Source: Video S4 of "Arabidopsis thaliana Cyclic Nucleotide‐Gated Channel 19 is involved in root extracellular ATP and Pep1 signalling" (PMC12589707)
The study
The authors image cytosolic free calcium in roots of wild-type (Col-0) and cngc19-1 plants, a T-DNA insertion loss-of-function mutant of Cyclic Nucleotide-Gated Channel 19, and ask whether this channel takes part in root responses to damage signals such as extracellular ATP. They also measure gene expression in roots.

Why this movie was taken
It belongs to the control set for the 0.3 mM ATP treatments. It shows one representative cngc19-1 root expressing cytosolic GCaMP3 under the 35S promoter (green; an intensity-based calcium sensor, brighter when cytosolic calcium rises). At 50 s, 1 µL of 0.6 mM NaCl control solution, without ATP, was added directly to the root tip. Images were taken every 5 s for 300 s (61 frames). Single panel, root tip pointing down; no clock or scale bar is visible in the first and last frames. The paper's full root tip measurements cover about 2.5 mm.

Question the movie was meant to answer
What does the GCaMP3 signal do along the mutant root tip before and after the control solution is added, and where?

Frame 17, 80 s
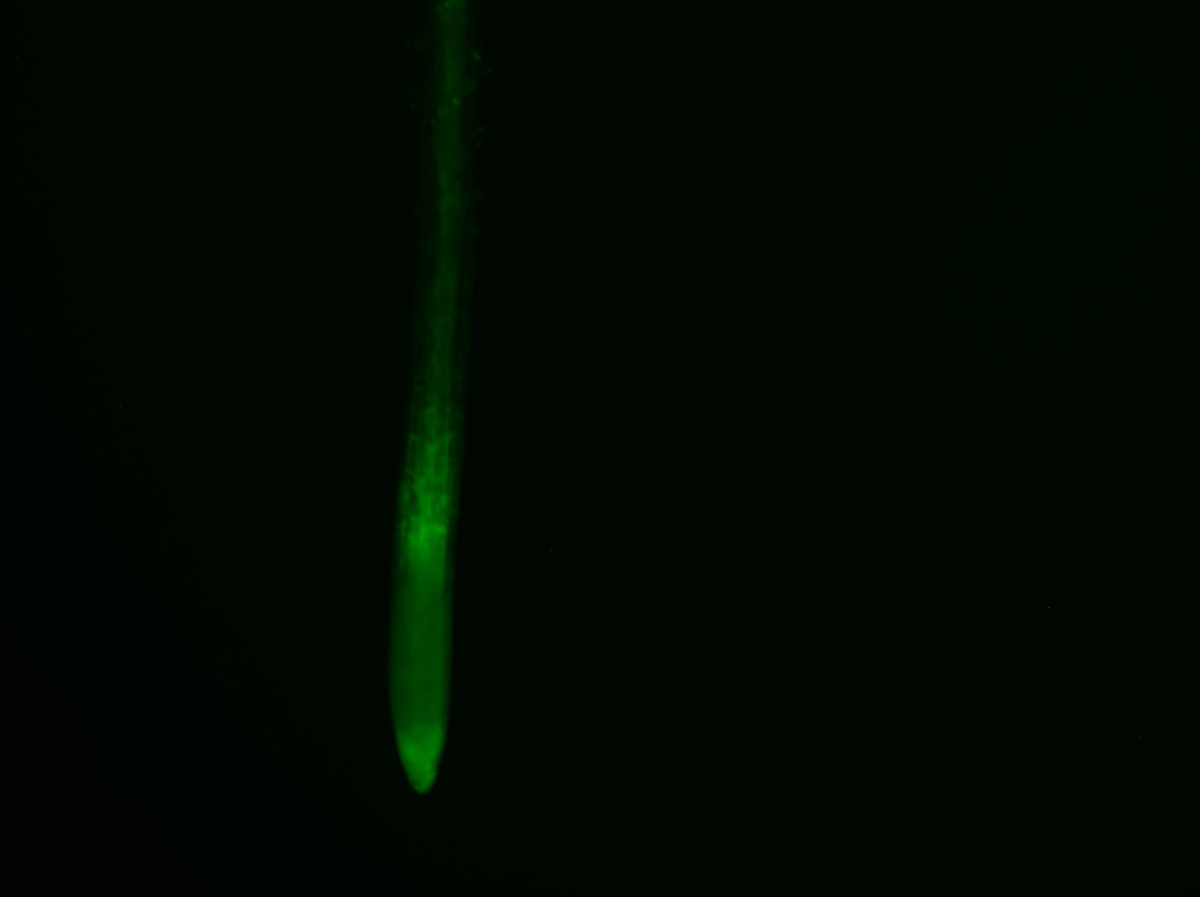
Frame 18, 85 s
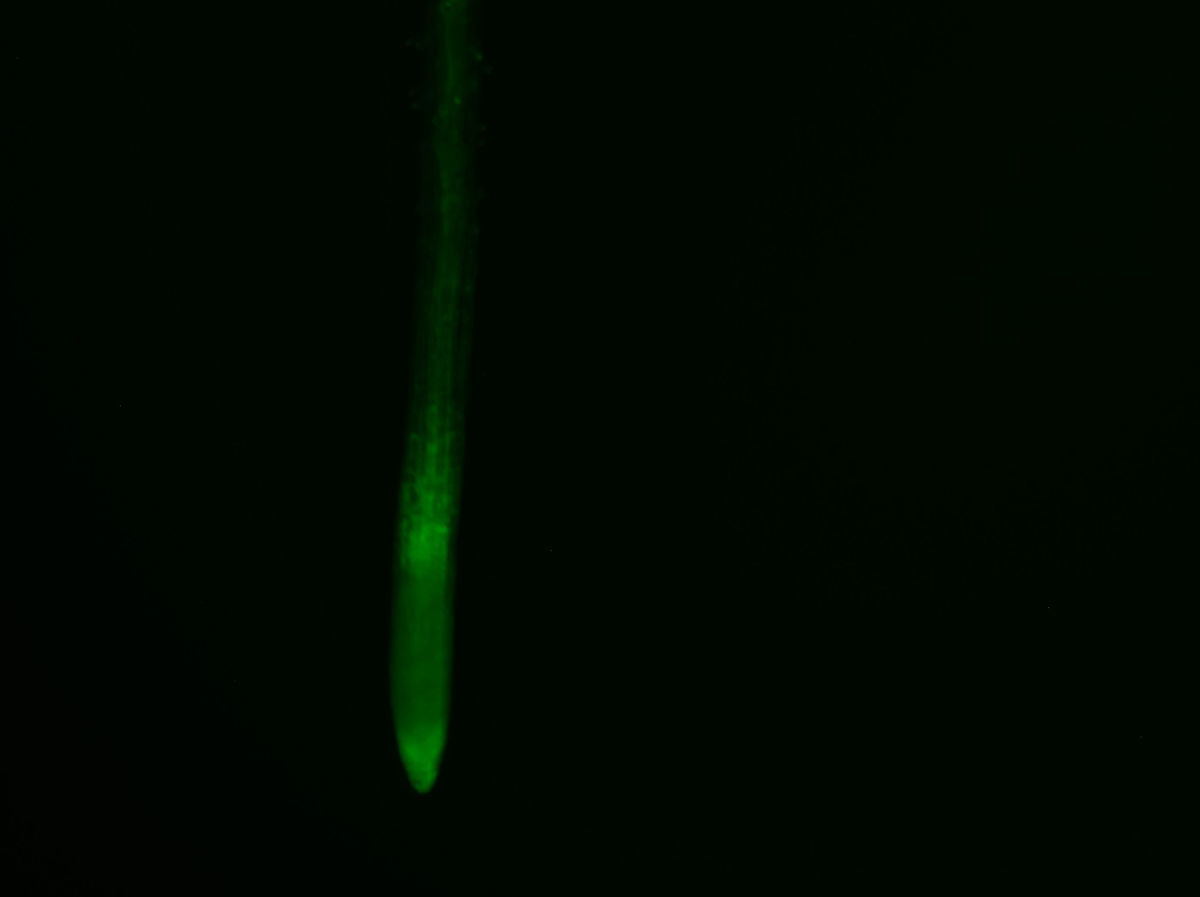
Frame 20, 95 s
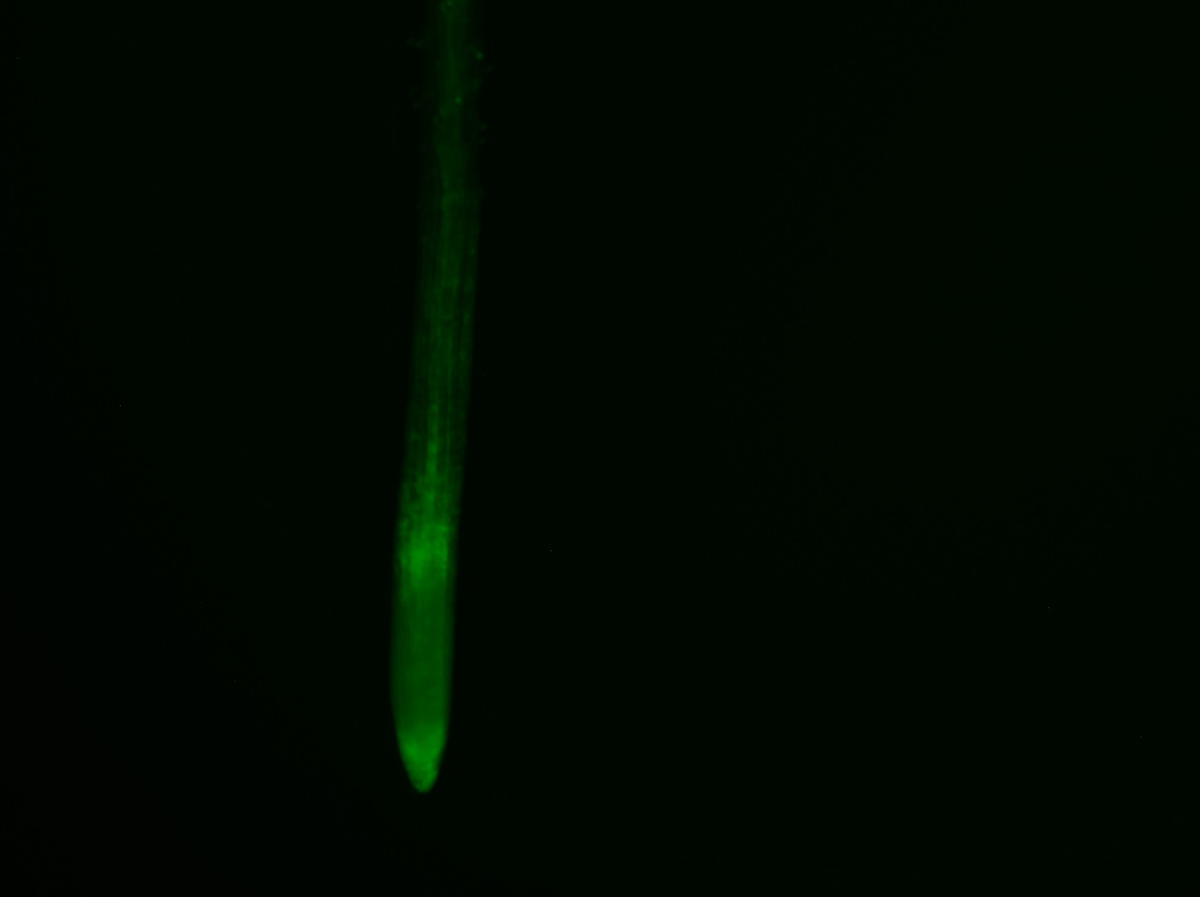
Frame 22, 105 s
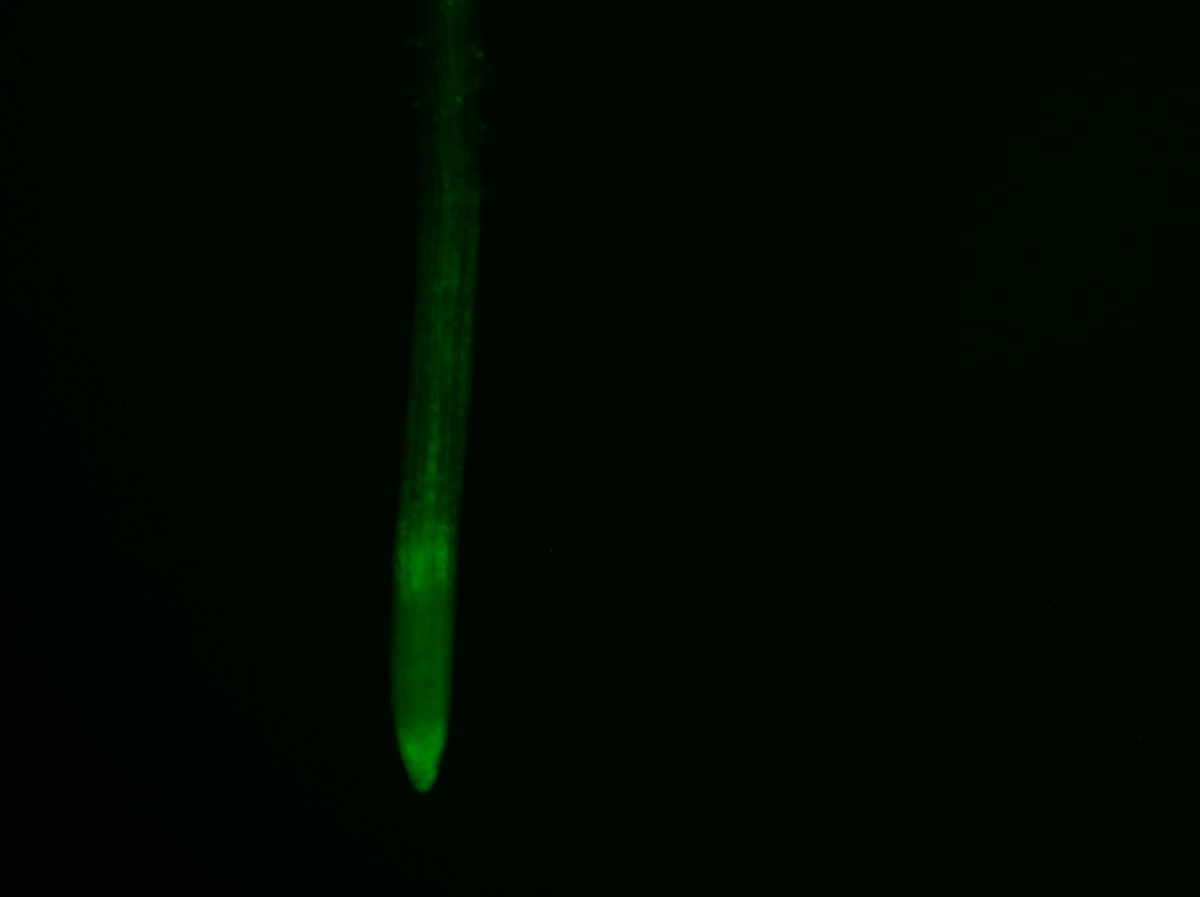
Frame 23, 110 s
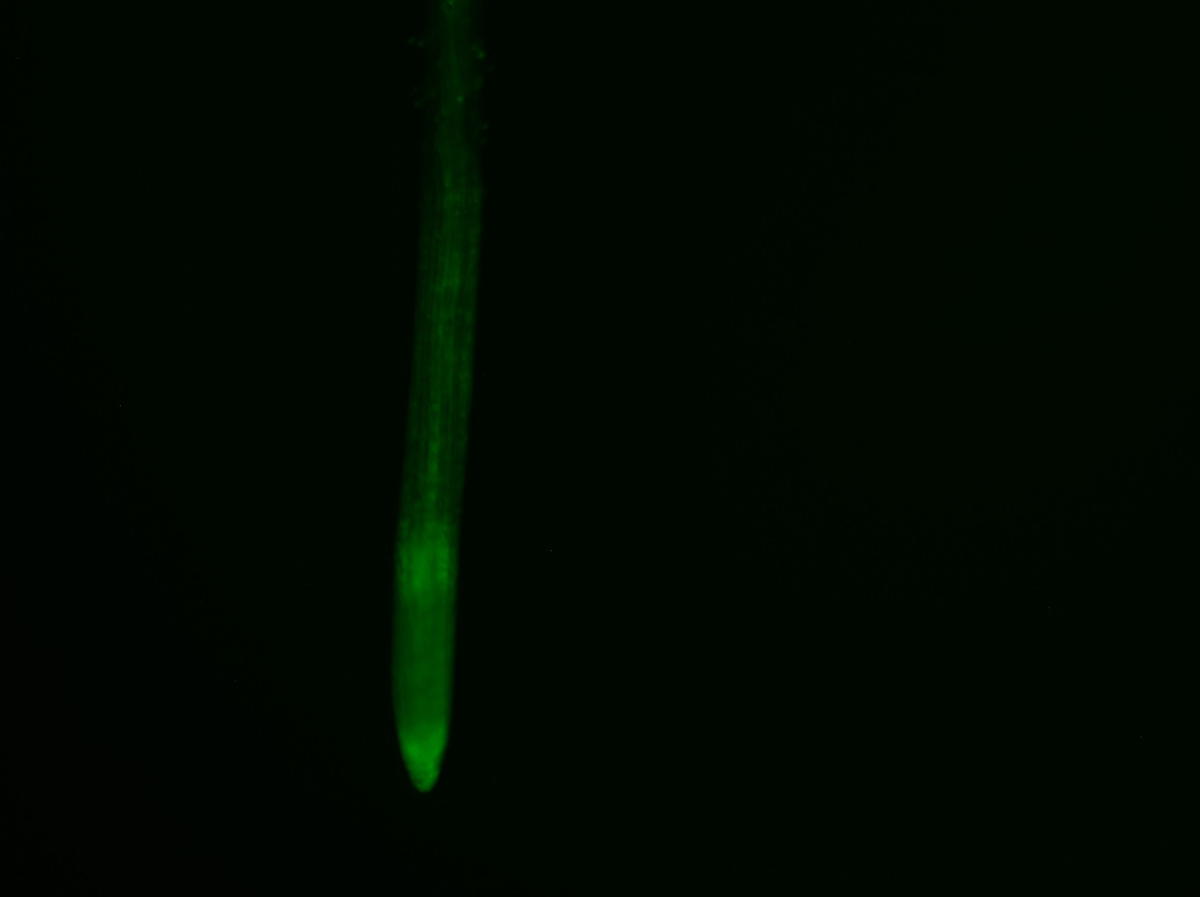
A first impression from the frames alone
Second calcium rise starts while the first is still creeping tipward, and travels the opposite way. Seen: older tissue peaks at 60 s, is nearly recovered by 80 s, then brightens again from about 85 s. The second peak moves shootward into the root hair region by about 155 s, while the first band still creeps toward the meristem until about 105-110 s. A quiet stretch of elongating cells separates them. The cap stays nearly steady, so illumination or focus is a poor explanation. Inference: a signal leaving the elongation zone in both directions at different speeds, an echo set by the end of a refractory period of about 25-40 s, or a second stimulus as the liquid and root settle. The background does not predict two oppositely directed events from one ATP-free drop.

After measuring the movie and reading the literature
A second calcium rise moves up the root
After one small drop of control solution, calcium rose almost at once in the older part of this root, fell, and rose again about half a minute later in an order running towards the shoot while the first rise was still edging towards the tip; one of five other movies showed the same order, less cleanly.

What is missing comes first. Nothing in these movies tests the cause: no touch without liquid, no cut path, no tracer for the liquid, no non-calcium fluorophore. Two half-MS control roots do not show the pattern; their late peaks run tipward, although their optics were disturbed. Fig. S1, which shows this experiment, could be read only through its legend.

When the control drop reaches this cngc19-1 root, calcium rises almost at once in the older part of the root tip. Tissue 1.3-2.0 mm from the tip leads at 55 s, and everything beyond about 1 mm peaks at 60-65 s. The edge then slows, its crest reaching 0.63 mm at 105 s.

The second event is real in this root. Older tissue falls to dF/F of about 0.1-0.4 at 80-95 s, then climbs to 1.2-1.9 over much of its length. Half-rise comes at 94 s at 1.3 mm and about 128 s at 1.9-2.0 mm, or 19 um/s shootward, with the same direction in 8 of 8 longitudinal strips. Raw brightness rises 2.4-fold with steady background and texture. The stretch between the two bands is decaying rather than silent.

Across movies the count is modest. The Col-0 root given the same NaCl control shows shootward late peaks at 21 um/s, but its half-rise order is uneven. Thus 2 of 2 NaCl roots, and 1 of 5 other movies clearly, show the order. A Col-0 ATP root is partial; the mutant ATP root lacks it. The pattern is not confined to the mutant.

A single signal leaving the elongation zone both ways fits poorly, since the first crest is near 0.7 mm when the second rise starts near 1.3 mm. A fixed refractory echo fails because the delay grows from 34 to 69 s. A second stimulus is not excluded: a 1.25 px sideways shift precedes the rise, and a creeping film would be invisible. The best account is a two-phase response to added liquid with a later second phase in older tissue. Relay and graded local delay cannot be separated.

The paper already reports the temporal part: two control peaks, at 65 and 130 s in Col-0. The nearest known result is a bidirectional secondary signal after one-sided osmotic stimulus. Some earlier work found little or only monophasic response to control liquid. What remains new is the spatial order of the second control-evoked phase, in two roots.

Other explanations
1. One signal leaving the elongation zone both ways (first reader): about 0.15. Against: when the second rise starts near 1.3 mm (85-94 s) the first crest is near 0.7 mm, and the tissue between only decays. For: in some edge strips the bands appear to meet near 1.0 mm, and half-rise below 1.25 mm is slightly later, as two-way spread would give. Not tested by cutting or blocking.

2. Echo after a fixed refractory period: about 0.1. First peaks are at 60-65 s throughout, but the delay to second half-rise grows from 34 to about 69 s. A position-dependent recovery time would fit and merges with graded local delays.

3. Second stimulus from liquid creeping up or root settling: about 0.2. Against: tip nearly static after 70 s and background constant. For: a 1.25 px sideways shift at 80-85 s, just before the second rise, and a thin film would be invisible here. Not excluded.

4. Optical, focus or bleaching artefact: under 0.05. No non-calcium control exists.

5. Trait of cngc19-1: under 0.1. A Col-0 root shows the order and the paper finds no genotype difference in peak height or area for this control. Speed was not compared statistically; one root each.

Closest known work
Nearest: PMC9871814 (Allan 2023, opened, long passages). GCaMP3 kymographs; one-sided PEG at the differentiation zone gives a secondary longitudinal signal moving root- and shootward at 11 um/s. Same: one stimulus, both directions. Differs: strong osmotic stimulus; no second rise in tissue that had already fired described in the passages read.

PMC10286661 (Matthus 2022, opened): same lab and sensor; ATP gives an apical first and root-hair-zone second rise about 50 s later, partly autonomous. Differs: ATP; control gave little GCaMP3 change, which disagrees with this movie.

PMC6943698 (Matthus 2020, opened): apical ATP can drive a sub-apical wave; refractory period suggested. Control gave no rise.

PMC7503278 (Krogman 2020, opened): 0.5x MS drop alone raises calcium, ascribed to touch or hypo-osmosis; no longitudinal travel in the passages read.

PMC7570281, PMC9211375 (opened): monophasic aequorin touch response to liquid, including 0.6 mM NaCl.

Left as new: the spatial order and speed of the second control-evoked phase, overlapping the slow tipward edge, in two roots.

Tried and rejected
Common origin of both fronts: crest positions and times do not coincide, though edge strips leave some doubt. Fixed refractory echo: delay varies 34-69 s. Focus, background, saturation: stable. Motion: mostly small, with one 1.25 px shift at 80-85 s. Inner versus outer tissue: both show the second rise; the dip is deeper in outer strips. Half-MS controls as negative test: they came out against, but optics changed at drop addition and signal was weak. s003 has near-identical compressed frames, so its timing is less certain. First registration print was truncated and redone. Pep1 movies s001 and s006 not opened (limit of five). Not runnable: blocking the path, touch without liquid, faster imaging, non-calcium fluorophore, single-cell files.

